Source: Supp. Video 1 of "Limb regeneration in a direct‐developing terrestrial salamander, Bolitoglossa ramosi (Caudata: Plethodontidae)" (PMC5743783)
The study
The authors amputate the forelimbs of wild-caught adult Bolitoglossa ramosi, a lungless salamander from the Colombian Andes, at mid-humerus level and describe the stages of regrowth by weekly imaging and histology. They also describe the normal limb, a cell proliferation assay and the genome size.

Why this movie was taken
It is part of the description of the normal limb, before any regeneration. It shows a normal limb in a single colour view; the paper describes the normal forelimb as webbed, with four digits and pigmented skin. No stain, fluorescent marker or treatment is mentioned, so colours are presumably natural colour and reflected light. The paper's weekly limb images used a stereomicroscope with a digital camera; whether this movie did too is not stated. Also not stated: whether it is a forelimb, which face is seen, whether the animal was anaesthetised, the frame interval, playback speed and scale. No clock or scale bar is visible in the first and last frames.

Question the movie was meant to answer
What can be seen of the blood supply in the normal limb, and is any movement of blood visible?

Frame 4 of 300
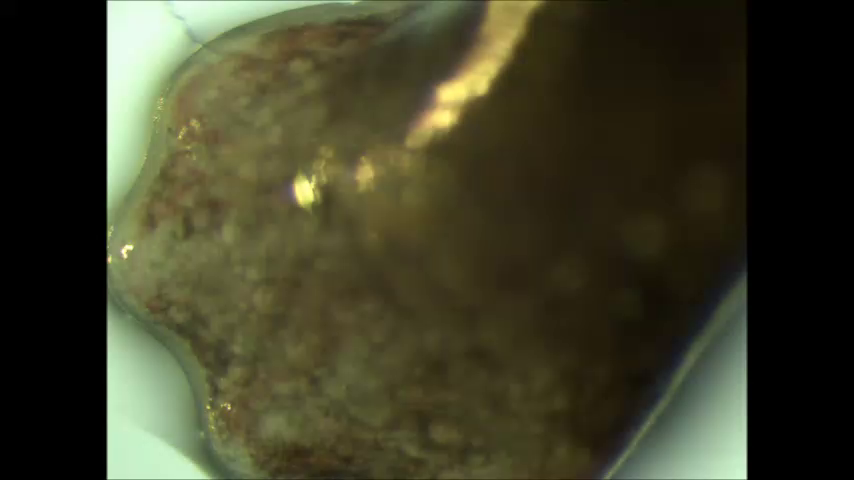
The system is the distal end of a normal limb in a lungless salamander, where the skin is both a covering and a respiratory surface. In plethodontids generally, gas exchange occurs across moist skin and the mouth lining, so a dense capillary bed lies just under a thin epidermis. Arteries feed this bed from the limb core and veins drain it. Salamander red cells are very large, in line with their large genomes, so their passage can sometimes be seen through intact skin. The movie asks whether that circulation shows here without any label, using haemoglobin and pigment as the contrast.

The foot or hand is intact: webbing joins the digits into a broad pad with a scalloped margin, and blunt tips project only slightly. A clear rim, probably epidermis with little pigment, borders mottled tissue in which dark patches are probably dermal melanophores. Haemoglobin-like tint collects near the margin and tips, suggesting superficial blood there, although skin pigment could contribute. Fine glittering grains along the edge may be iridophores, whereas the broad bright streak is probably glare from wet skin, not a vessel. The thicker proximal tissue blocks light and hides any feeding vessels. One frame cannot establish flow; that requires tint or cells shifting within fixed paths.

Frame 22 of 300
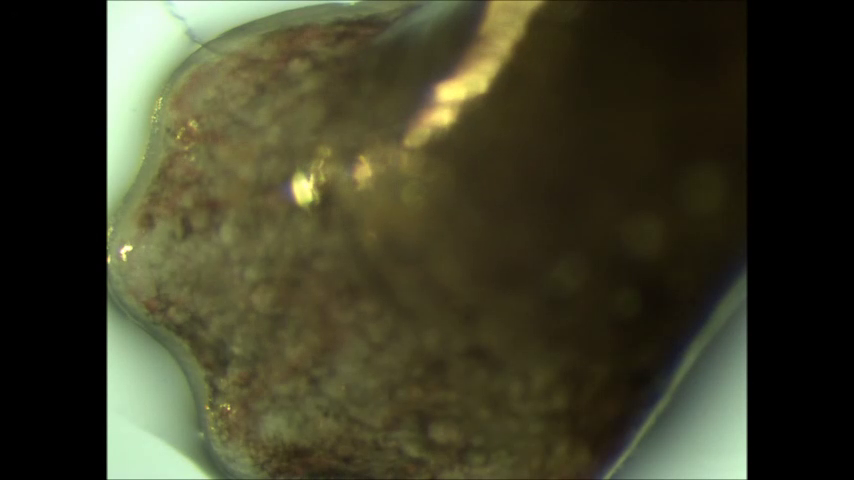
Blood is probably moving in a superficial vessel along the outer edge of the upper digit. At the start a crescent of haemoglobin-like tint lies just inside the clear rim, beginning beside the glitter at that digit's tip. By the end the tint reaches farther around the edge toward the upper border of the pad and has weakened a little where it began, while the dark melanophore-like patches stay in place. Fixed pigment should not advance along a curved track, so red cells carried in a marginal vessel fit best.

The first pictures carry less fine detail, so the early limits of the crescent are uncertain, and no single red cell is resolved. The digit outlines do not flex, and no patch flushes and pales in a repeating way that would suggest a pulse. Elsewhere the tint keeps its layout, which fits either capillaries that stay filled or skin pigment. The proximal tissue remains too opaque to show the feeding arteries or draining veins.

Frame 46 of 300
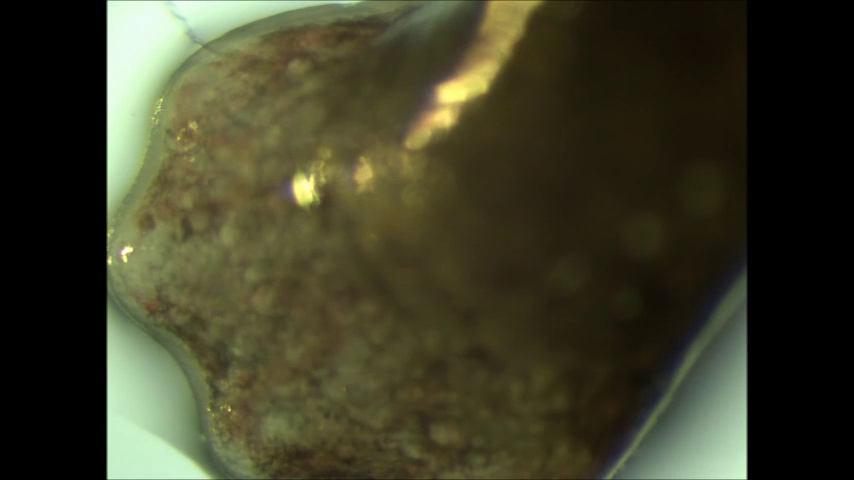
Red cells are probably leaving the marginal vessel of the upper digit. The crescent of haemoglobin-like tint just inside the clear rim thins and pales, first in the part nearest the digit tip, while a small compact spot of tint gathers farther around, where the crescent meets the upper border of the pad. The paling and the new spot follow one another along the same curved path, so blood appears to travel from the digit tip along the outer edge toward the limb. That direction would suit a marginal vein draining the digit, though the vessel's identity is a guess.

The rim, the dark patches and the glitter keep their places and much the same sharpness, so focus does not explain the change. The tint advances roughly 25 pixels of this view, close to the width of one of the larger rounded bodies in the pad, in about 18 frames; without a time scale this gives no true speed. No single red cell is resolved, no regular pulse is evident, and the opaque proximal tissue still hides the larger vessels.

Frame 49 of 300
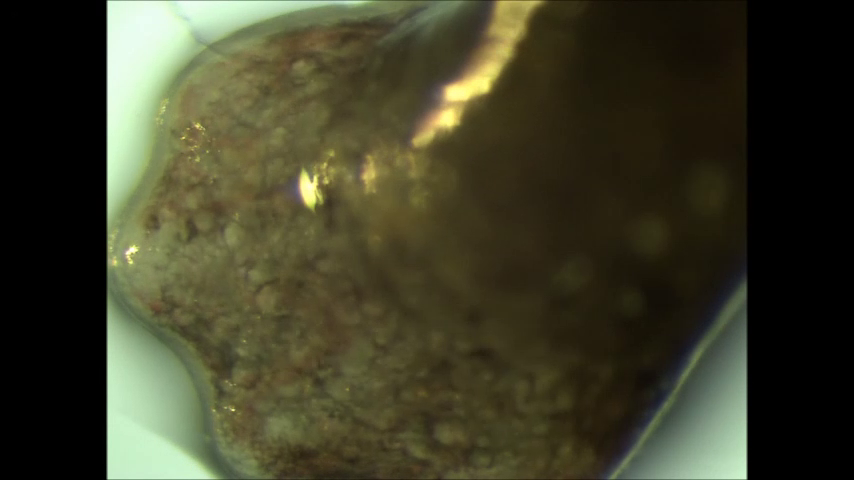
The skin shows its layered organisation more clearly here, because the plane of focus moves inward. The whole limb shifts slightly as one piece, along with the thread beside it, so the shift is not digit flexion or a pulse.

Rounded pale bodies now stand out across the pad, separated by darker, partly reddish seams. They are probably dermal mucous glands, which in salamanders generally keep the skin wet; the sole of the foot in Bolitoglossa is reported to be rich in them (PMC11711880), although which face is seen here is not stated. Superficial capillaries running between the bodies could give the seams their tint, though pigment cells remain an alternative. The glitter near the upper digit tip resolves into separate points, which fits clustered iridophores with reflective crystals.

The tint that left the outer edge of the upper digit by frame 46 does not return as the skin sharpens, which supports its loss as a real fall in red cells. Too little time passes here to follow any further movement of blood.

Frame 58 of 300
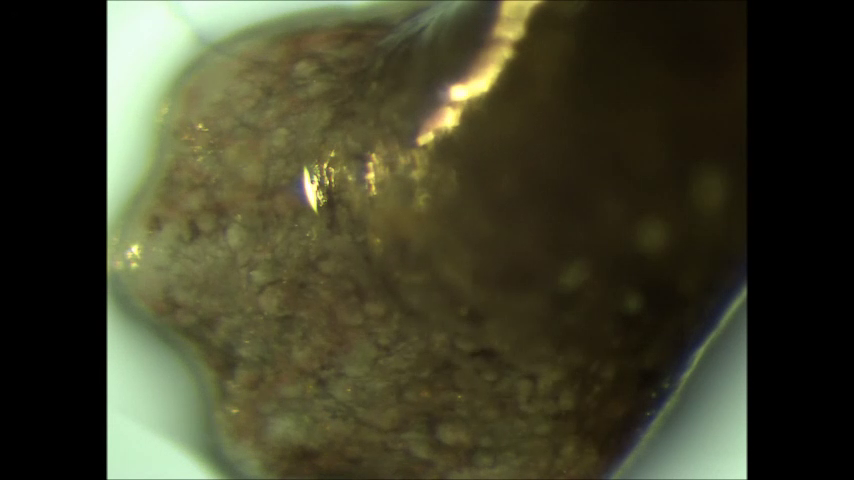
The pad shows its relief here rather than any clear blood movement. The webbed margin and digit tips soften while the skin nearer the middle of the pad sharpens, which fits focus moving from the thin edge onto the thicker, probably domed, centre. The rounded bodies taken as mucous glands keep their positions and spacing, so the skin between them is neither stretching nor contracting.

The reddish patches at the margin, including the small spot by the middle digit tip, grow fainter as that edge blurs. In this interval their fading cannot be separated from focus, so it says nothing about capillaries emptying. Toward the centre, the glitter resolves into short broken rows beside the glare, probably light catching fine folds in mucus-wet skin, although iridophores could contribute. Some of the glitter at the tips may have the same origin, so the iridophore reading at frame 49 should be held loosely.

No red cell or column of blood can be followed along the darker seams, so whether these are perfused capillaries remains unresolved.

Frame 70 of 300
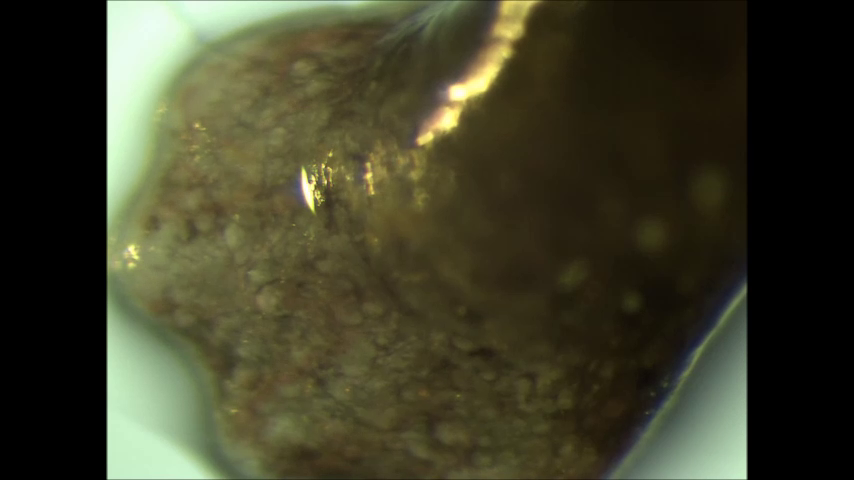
The limb stays at rest, and its superficial vessels show at most one local change. The tint along a faint oblique track on the far side of the middle digit, running inward from the webbed margin, becomes somewhat stronger near that margin, while the skin away from the reddish tracks keeps its tint. A small vessel taking in more red cells would fit, but the margin is out of focus, so this is tentative.

The rounded bodies taken as mucous glands, the darker seams between them and the reddish patches near the margin shift very slightly together, with no change in spacing. This is a small drift of the whole limb or the view, not flexion, skin contraction or a pulse. The skin toward the thicker middle of the pad stays clear while the margin stays soft, continuing the focus position reached at frame 58.

The glittering rows keep the same pattern, so they come from fixed skin structure or its wet surface, not from passing cells. No red cells or plasma gaps can be seen advancing along the seams between glands, where cells under pigment would be hard to resolve.

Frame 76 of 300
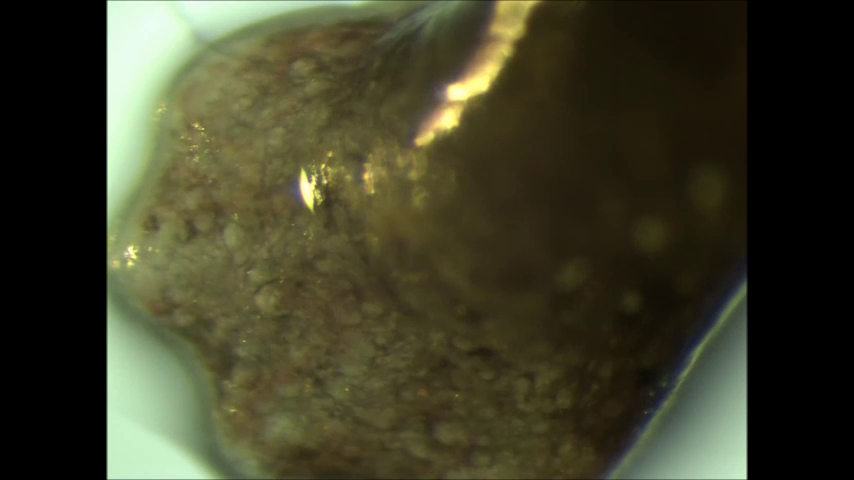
The limb stays at rest and its skin shows no new blood movement. Focus has swung back from the thicker middle of the pad toward the digit tips. The glitter at the upper and middle tips separates into points again, and the dark melanophore-like patches sharpen, while the broken rows nearer the centre soften.

The reddish patch beside the middle digit tip becomes clearer together with these neighbours and in its earlier position. That supports focus as the cause of its recent fading, and suggests that its tint lies in the superficial skin, at a similar depth to the dark patches. A subepidermal capillary bed would fit there, but so would fixed pigment cells. The outer edge of the upper digit behaves differently: its tint stays weak as the tip sharpens, as expected if red cells had left that vessel.

The gland-like bodies keep their spacing during a very slight drift of the whole limb, so the skin is not contracting. No red cells can be seen advancing along the seams.

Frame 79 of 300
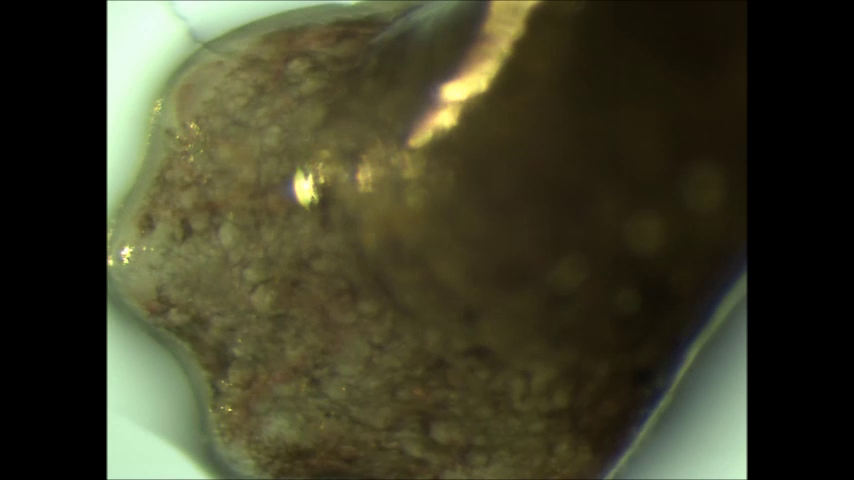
The limb remains at rest, and the marginal vessel of the upper digit still carries far fewer red cells than at the start. Focus continues outward to the thin edge of the pad: the clear rim and the thread beside it sharpen, while the gland-like bodies near the middle and the broken glittering rows blur. With the edge clear again, only a compact patch of haemoglobin-like tint is left partway round the upper digit's outer edge, with a small spot farther along toward the upper border, where a continuous crescent lay at frame 4. The slight shift of the skin toward the digit tips carries glands and dark patches along together, so it is drift or refocusing rather than flexion or a pulse.

Tint is also clearer along the upper border of the pad and near the middle digit tip, just inside the clear rim. A marginal vascular network would fit that position, though fixed pigment could add to it. Too little time passes here to see red cells advance.

A line of glitter now resolves within the clear rim at the upper digit tip, outside the pigmented tissue. Because iridophores usually lie in the dermis, this glitter more probably comes from mucus-wet epidermis, further weakening the earlier iridophore reading there.

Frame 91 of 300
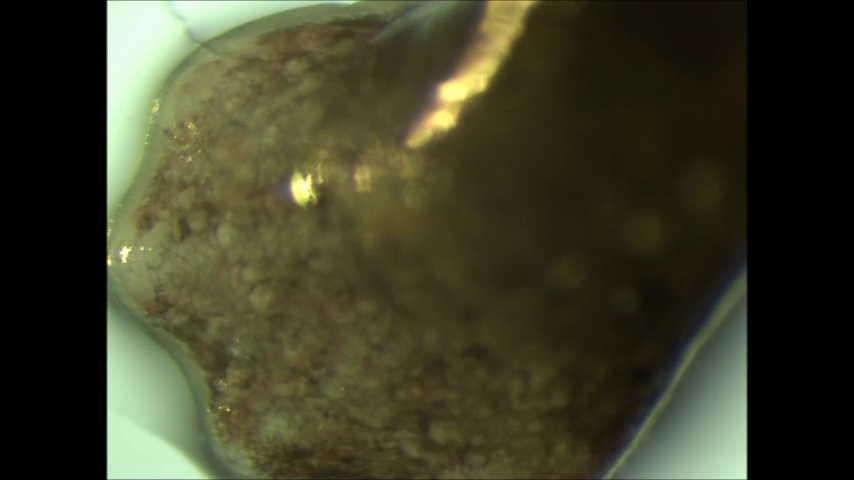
Red cells leave the first part of the upper digit's marginal vessel, now with focus steady enough for a fair test. The compact patch of haemoglobin-like tint partway along the outer edge shrinks from its digit-tip side, so its trailing edge moves around the digit toward the upper border of the pad, while the spot farther along becomes stronger. Tint lost behind and gained ahead along one curved track fits a short column of blood travelling away from the digit tip, the direction seen by frame 46. The trailing edge covers about the width of one large gland-like body in roughly ten frames.

The patch beside the middle digit tip and the tint along the upper border change much less, so they may be capillaries with a steady red-cell content or may include pigment. The gland-like bodies, dark patches and glitter at the tips creep very slightly toward the digit tips together, keeping their spacing. This is passive drift of the limb or the view, not skin contraction or a pulse. No single red cells can be followed, and the thick proximal tissue still hides any larger vessels.

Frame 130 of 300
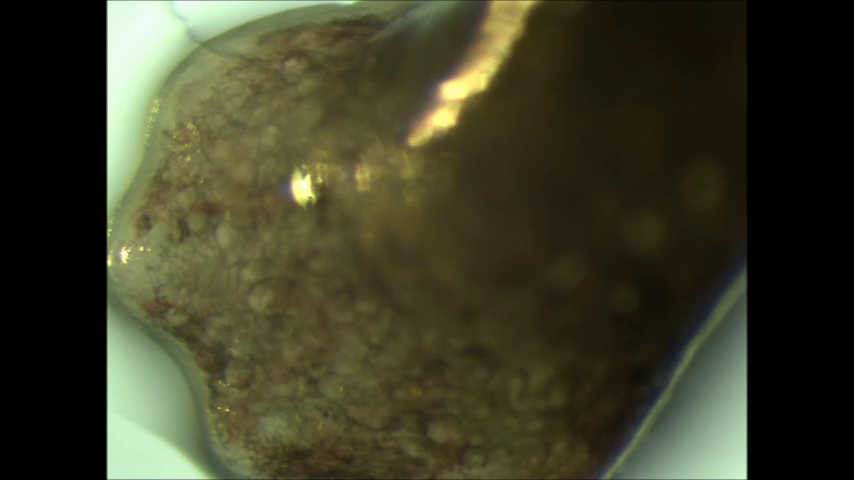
The upper digit's marginal vessel clears of its remaining red cells. The spot of haemoglobin-like tint near the outer end of that edge stretches toward the upper border, then fades, and the tint along the border itself weakens. The gland-like bodies, dark patches and glitter hold their positions and sharpness, so a column of blood draining onward along this edge fits better than focus. No patch flushes and pales in a rhythm.

In the skin near the upper border, the dark seams resolve as fine, branching threads. These could be the spread processes of melanophores or small capillaries between glands; shape alone cannot separate them. A diffuse reddish band also runs from near the margin between the upper and middle digits toward the centre of the pad. Its length and direction would suit a small vessel draining or feeding the digits, and it deepens slightly in part of its length, but aligned pigment is also possible there because no movement along it can be followed.

Two kinds of tint therefore behave differently: the marginal tint travels, whereas the band mostly stays.

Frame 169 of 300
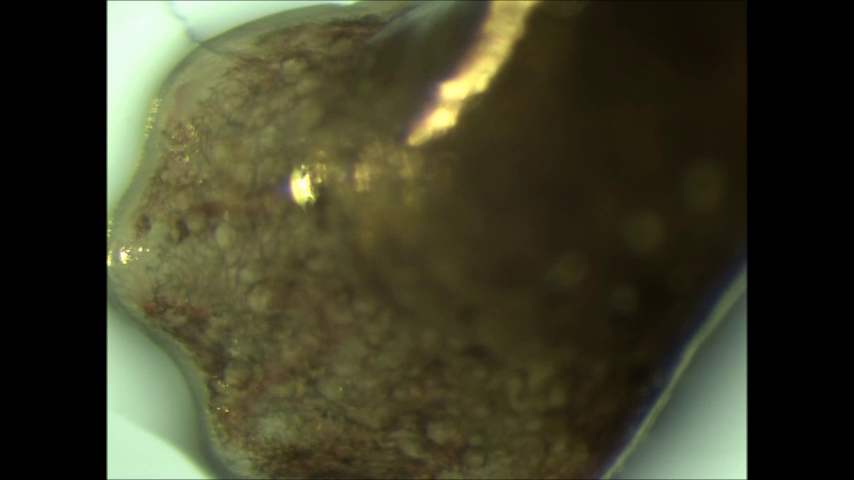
Several superficial vessels of the pad take in more red cells while others hold fewer. A diffuse streak on the far side of the middle digit, running from near the webbed margin toward the centre, deepens strongly. Tint also extends from the middle digit tip inward along the margin, and a faint patch reappears just inside the clear rim of the upper digit, next to the glitter at its tip. Over the same interval the upper border of the pad pales. The band between the upper and middle digits changes little.

The gland-like bodies, dark threads and glitter keep their positions and nearly the same sharpness, and the skin between the tracks keeps its tint, so neither focus nor a general colour change explains this. Fixed pigment should not strengthen along selected tracks and weaken along another. Small vessels whose red-cell content varies as local flow or pressure changes would fit.

Along the upper digit's edge, the tint again tends to move from the digit tip toward the border. No direction can be read in the streak, no single cell can be followed, and no regular pulse is evident. Whether these vessels are arteries or veins is unknown.

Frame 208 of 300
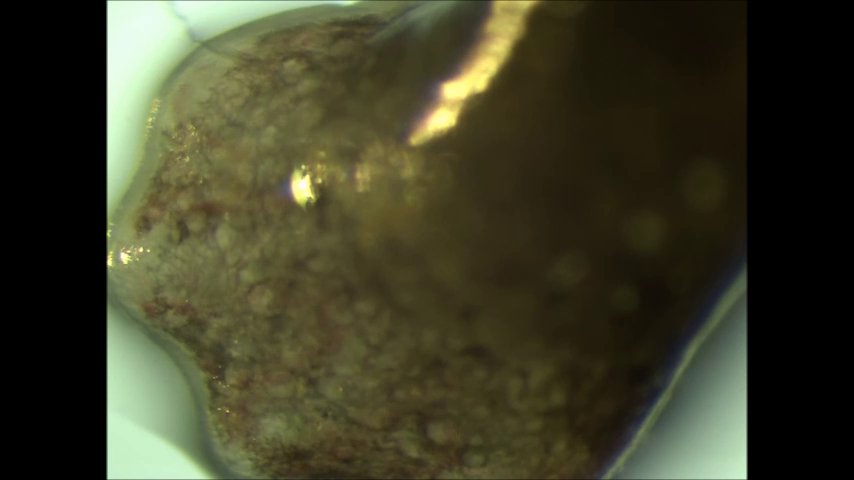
The pad's superficial vessels redistribute their red cells. The streak on the far side of the middle digit loses most of the tint it gained by frame 169, and the small patch inside the upper digit's clear rim weakens. The patch beside the middle digit tip pales a little, and within the reddish tissue along that digit's margin the strongest tint lies nearer the tip than before. Meanwhile the band between the upper and middle digits deepens, so the pad is not simply losing blood.

The gland-like bodies, dark threads and glitter keep their positions and similar sharpness, and the skin between the tracks keeps its tint, which argues against focus or a general colour change. Tint that strengthens and then weakens along the same track, while a neighbouring track does the opposite, fits blood in small vessels better than fixed pigment. Local changes in vessel tone or pressure could shift red cells between them; the cause is not visible here.

No regular rhythm is established. No single red cells can be followed, and direction cannot be read within the streak or the band.

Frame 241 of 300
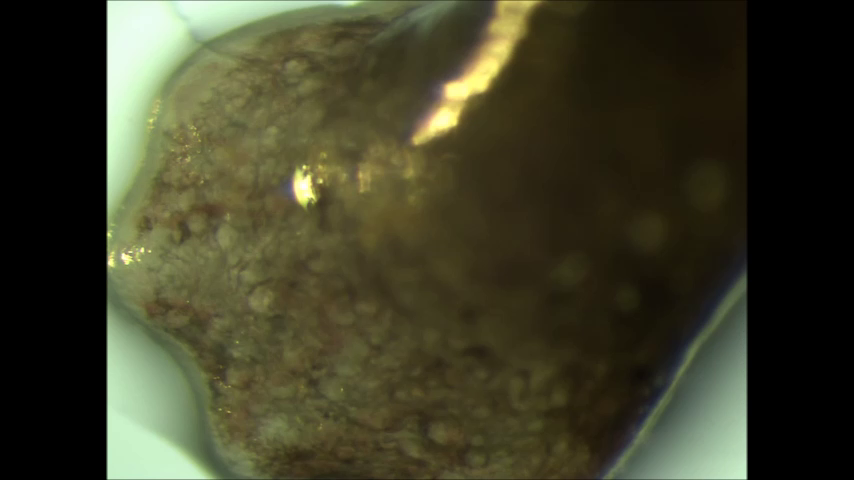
The limb stays at rest, and its superficial vessels show further uneven change rather than general refilling. The streak on the far side of the middle digit pales again, and the band between the upper and middle digits loses part of the tint it gained by frame 208. The reddish tissue along the middle digit's margin stays about as strong as before. Such mixed changes fit small vessels whose red-cell content varies separately.

Fine texture in the gland-like bodies and dark threads sharpens gradually toward the thicker part of the pad, so focus drifts slowly inward here and could account for some of the smaller differences. It would not by itself pale the two tracks, because the skin beside them sharpens without losing tint.

The glands, threads and glitter move together very slightly away from the digit tips, with no change in spacing. That is drift or refocusing, not skin contraction or a pulse. No single red cells or plasma gaps can be followed along the seams between glands.

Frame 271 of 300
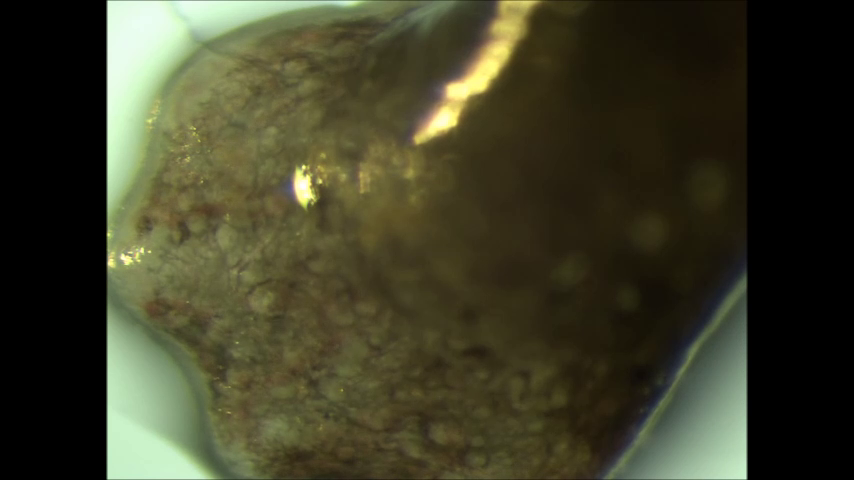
The limb stays at rest, and some of its superficial vessels may hold slightly more red cells at the end. Haemoglobin-like tint becomes somewhat stronger in the patch beside the middle digit tip, in the band between the upper and middle digits, and along the track on the middle digit's far side. These are places whose tint has already varied, and the skin between them keeps its tint, so a partial refilling of the same small vessels would fit.

The gain is modest, however, and the gland outlines and dark threads also sharpen slowly as focus continues to drift inward, so refocusing could contribute. Glands, threads and glitter otherwise keep their positions, which argues against flexion or skin contraction.

The tint follows no regular rhythm, and no single red cells or plasma gaps advance along these tracks. This leaves the marginal vessel of the upper digit, now nearly clear of tint, as the only place where movement along a path has been plain.

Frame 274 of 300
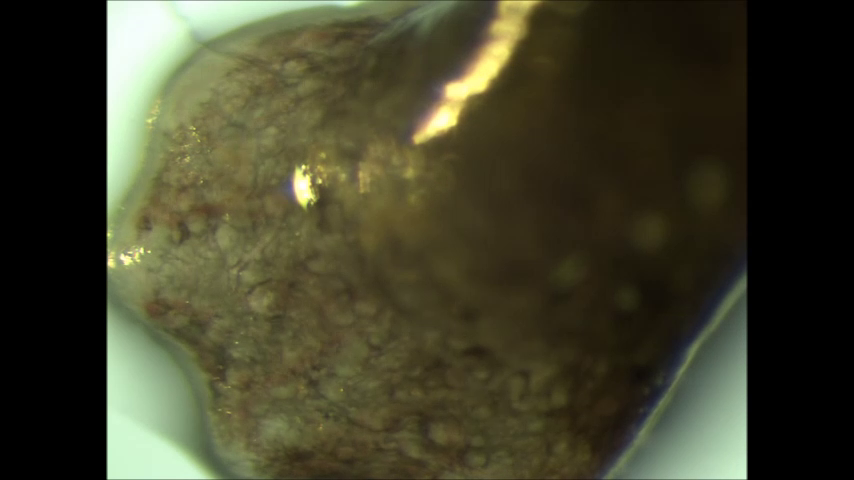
The limb stays at rest, and its superficial vessels show no convincing change in red-cell content. The skin, the opaque proximal tissue and the glare all become a few per cent brighter together within these three frames. That is more light or a longer exposure, not blood leaving the skin, and it makes the tint around the upper and middle digits look slightly duller and more evenly spread.

The gland-like bodies, melanophore-like patches and glitter keep their places and spacing, so the skin neither flexes nor contracts. The core of the band between those two digits and the track on the middle digit's far side keep the tint they had at frame 271, so the slight gain there is neither confirmed nor cancelled.

The interval is too short for red cells to be seen advancing along any vessel.

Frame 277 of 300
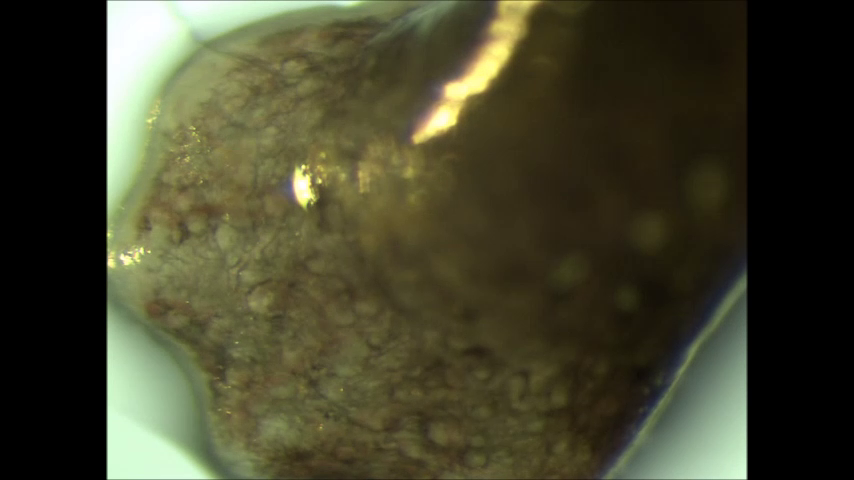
The limb stays at rest, and its superficial vessels show no convincing change in red-cell content. The whole view brightens by another few per cent within these three frames, glands, dark threads and proximal tissue alike, so the reddish tint looks paler and more diffuse everywhere instead of filling or leaving any one track. More light or a longer exposure explains so even a change better than blood does.

The band between the upper and middle digits and the patch beside the middle digit tip keep their positions and pale only with their surroundings. Tint that stays put here fits small vessels holding a steady amount of blood, but also fixed pigment. The glands and glitter keep their spacing, so the skin is neither contracting nor pulsing, and no red cells can be seen advancing in so short a time.

